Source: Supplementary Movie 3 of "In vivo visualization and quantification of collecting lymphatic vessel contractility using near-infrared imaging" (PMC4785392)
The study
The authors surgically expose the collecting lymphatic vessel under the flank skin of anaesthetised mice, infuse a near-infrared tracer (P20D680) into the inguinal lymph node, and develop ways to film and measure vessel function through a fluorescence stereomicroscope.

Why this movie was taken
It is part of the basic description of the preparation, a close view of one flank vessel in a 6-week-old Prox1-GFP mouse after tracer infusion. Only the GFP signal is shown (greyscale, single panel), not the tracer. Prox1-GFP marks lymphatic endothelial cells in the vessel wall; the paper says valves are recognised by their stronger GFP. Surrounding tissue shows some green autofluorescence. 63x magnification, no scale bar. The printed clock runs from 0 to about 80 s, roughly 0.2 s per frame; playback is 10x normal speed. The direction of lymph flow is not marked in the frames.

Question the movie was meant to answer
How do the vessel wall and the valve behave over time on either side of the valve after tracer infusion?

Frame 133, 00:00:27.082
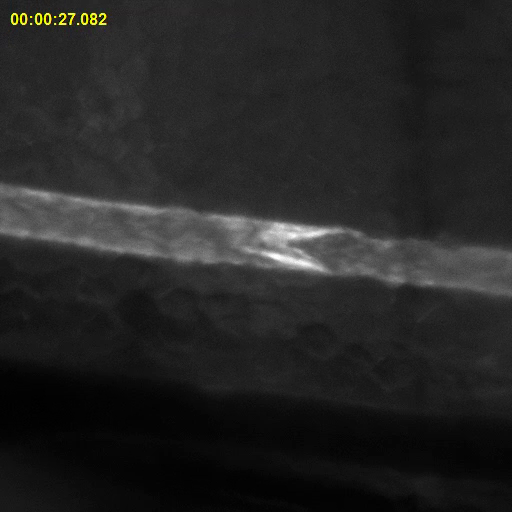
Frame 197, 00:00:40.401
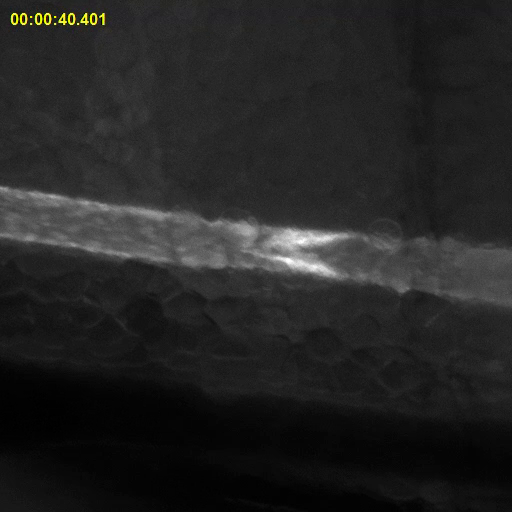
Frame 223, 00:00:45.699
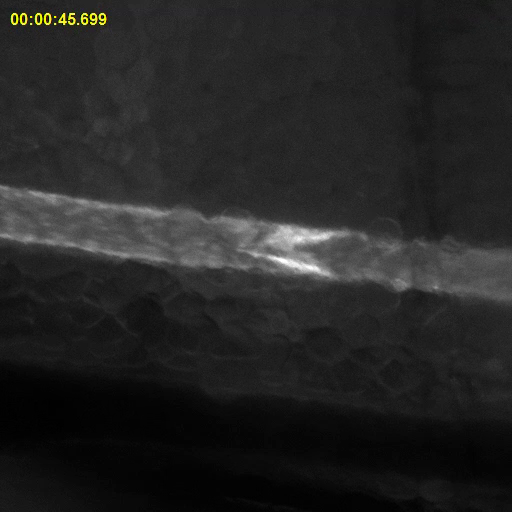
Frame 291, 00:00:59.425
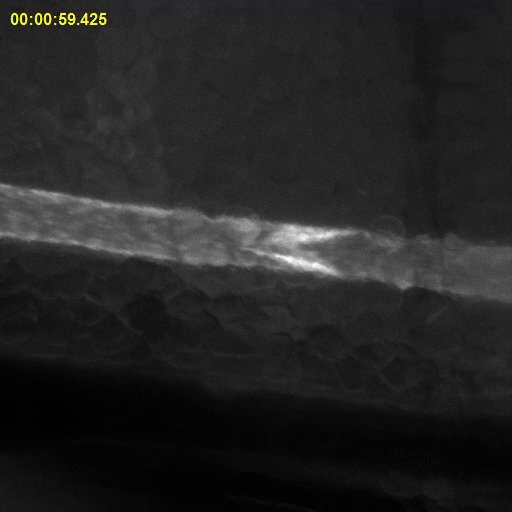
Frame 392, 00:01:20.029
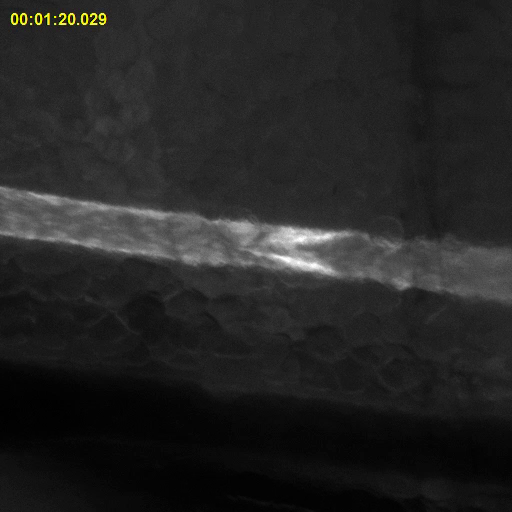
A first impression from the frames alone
The brief event in each cycle is dilation with valve closure; the resting state is narrow with an open valve. Seen: for most of each later cycle the vessel is narrow with leaflets apart, and wide with leaflets joined for only about 2.5-4 s. Established: isolated collecting lymphatics usually rest dilated and contract briefly. Inference: this could be an inverted pattern, in which high tone is interrupted by relaxation, or in which a pressure pulse from beyond the narrow end (backflow through another valve, or contraction there) stretches this segment and shuts the valve. Then part of the narrowing would be recoil rather than local contraction, which would change what a diameter-based contraction count measures.

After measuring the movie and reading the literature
Lymph valve shuts before the local contraction
In seven of eight beats of one mouse lymph vessel, the valve shut one to three seconds before the vessel contracted, while the part beyond it kept swelling and the part before it nearly stopped, which may mean lymph was pushed back from downstream.

The first reader saw a vessel that is narrow with an open valve most of the time, and wide with a shut valve only briefly. For the segment left of the valve this is correct: it exceeds its mid-range width in 36% of frames, and in 7 of 8 beats the valve is shut for 2.4-4.4 s of an 8.8-11.5 s cycle. It is not true of the whole vessel: in later beats the right segment stays wide and constricts briefly, the textbook pattern (63% above mid-range after frame 133). Nor is narrow a steady rest: each cycle is a fast constriction, slow refill, then steep dilation.

What was not tested: no pressure, flow or calcium was recorded, so the cause is inferred. The one timing test available, whether the left steepens before the right, did not show a left-first order; in four of seven beats the right steepened no later.

What was seen: the leaflets point left and the infused node lies right, so left is downstream. In 7 of 7 closing beats the leaflets meet 1.0-2.9 s before constriction. While they are together the left widens at 7-10 px/s in all seven and the right nearly stops in six, although the right's slowing exceeds ordinary fluctuation in only four. If the leaflets seal, the left must be filling from further downstream; relaxation alone would keep the valve open. This favours, at about 55%, the reader's second idea, a pressure pulse from beyond the narrow end, with relaxation plus raised downstream pressure the closest rival. Against a perfect seal, the right later narrows while the valve looks shut.

That narrowing is mainly recoil is less likely. The two sides begin to constrict within about 1.5 frames across a shut valve in 7 of 7 beats, as conducted muscle activity would do. The share of recoil cannot be told.

The pattern is not general. In Movie 2 after infusion, 6 of 6 closures came with or after constriction onset; Movie 5 has wide plateaus and brief constrictions. Movie 4 shares the narrow-biased trace but is probably the same vessel. The claim therefore covers one vessel, after an infusion the authors think raised pressure.

The paper shows the wide/shut and narrow/open pairing and says closure follows the downstream contraction; in the filmed segment it comes before. Backflow through open-biased valves during downstream contraction is already described (PMC6650476), and pressure peaks need not match local contraction. New here is only the measured order of events in one living vessel.

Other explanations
A. Tone interrupted by relaxation. Alone, about 10%: would not shut this valve, and the right segment has the conventional waveform. Relaxation together with raised downstream pressure, about 20%: fits the near-simultaneous steepening on both sides; not excluded.
B. Narrowing as passive recoil after a pulse. For: the left does appear to be filled passively in part. Against: both sides narrow within about 1.5 frames across a shut valve (7/7), faster than they filled. About 15% as the main cause of narrowing; its share is unmeasured.
C. One backward-travelling contraction wave whose distal part inflates the filmed part. Against: no left-to-right delay in constriction onset over x 15-210 beyond about 1 frame, and the right leads by about 1-1.5 frames in 4/7 (beats 5-8), while closure leads by 1-3 s. About 10%.
D. Closure caused by contraction of the left segment itself (the usual account; 6/6 in Movie 2). Here closure precedes shortening in 7/7; tension rising without shortening cannot be excluded without calcium. About 10%.
E. Leaky apposition or an unseen tributary supplies the left. Untested, about 10%.
F. Focus, drift or tracking artefact: visible in raw kymographs. Under 3%.
(A-F are not all mutually exclusive.)

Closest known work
PMC6650476 (opened, passages), nearest: a model paper which states that valves are biased open and that backflow is significant as the downstream lymphangion contracts; high outlet pressure stretches the vessel and strengthens contraction. Same: downstream-driven backflow through an open-biased valve. Left as new: only a measured beat-by-beat order in one live vessel (closure before local constriction, 7 of 7 closing beats); backflow itself is not measured here.
PMC12714131 (opened, passages): in vivo mouse pressures; systolic peaks mostly but not always match local contraction, highest when several lymphangions contract in phase. No valve timing in the passages read.
PMC8357335 (opened, passages): isolated-vessel flow method; only background found.
PMC12148206 (not opened, abstract opening): models predict pressure promotes retrograde contraction waves.
PMC3577519 (not opened, seen as a reference): constriction to raised downstream pressure.
Valve-gating experiments in isolated rat vessels were searched for and did not appear, so prior work may be closer than listed.

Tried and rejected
First diameter tracker (wrong axis). Diameter at the valve itself (leaflets confuse the edge). Direction and speed of the steep filling phase: fits scattered, no left-first order; counts against a resolved pulse from the left. Contraction-wave direction: at most about 1-1.5 frames, near the sampling limit. Beat 1 as proof of backflow: withdrawn, forward filling explains it as well. Movie 2 automatic valve threshold gave extra short switches, so the six clear closures were taken with the kymograph; one left column there was mis-centred, so its widths are approximate. Not run, because the tool budget was spent: a null for left-side acceleration, and a formal onset fit in Movie 2.

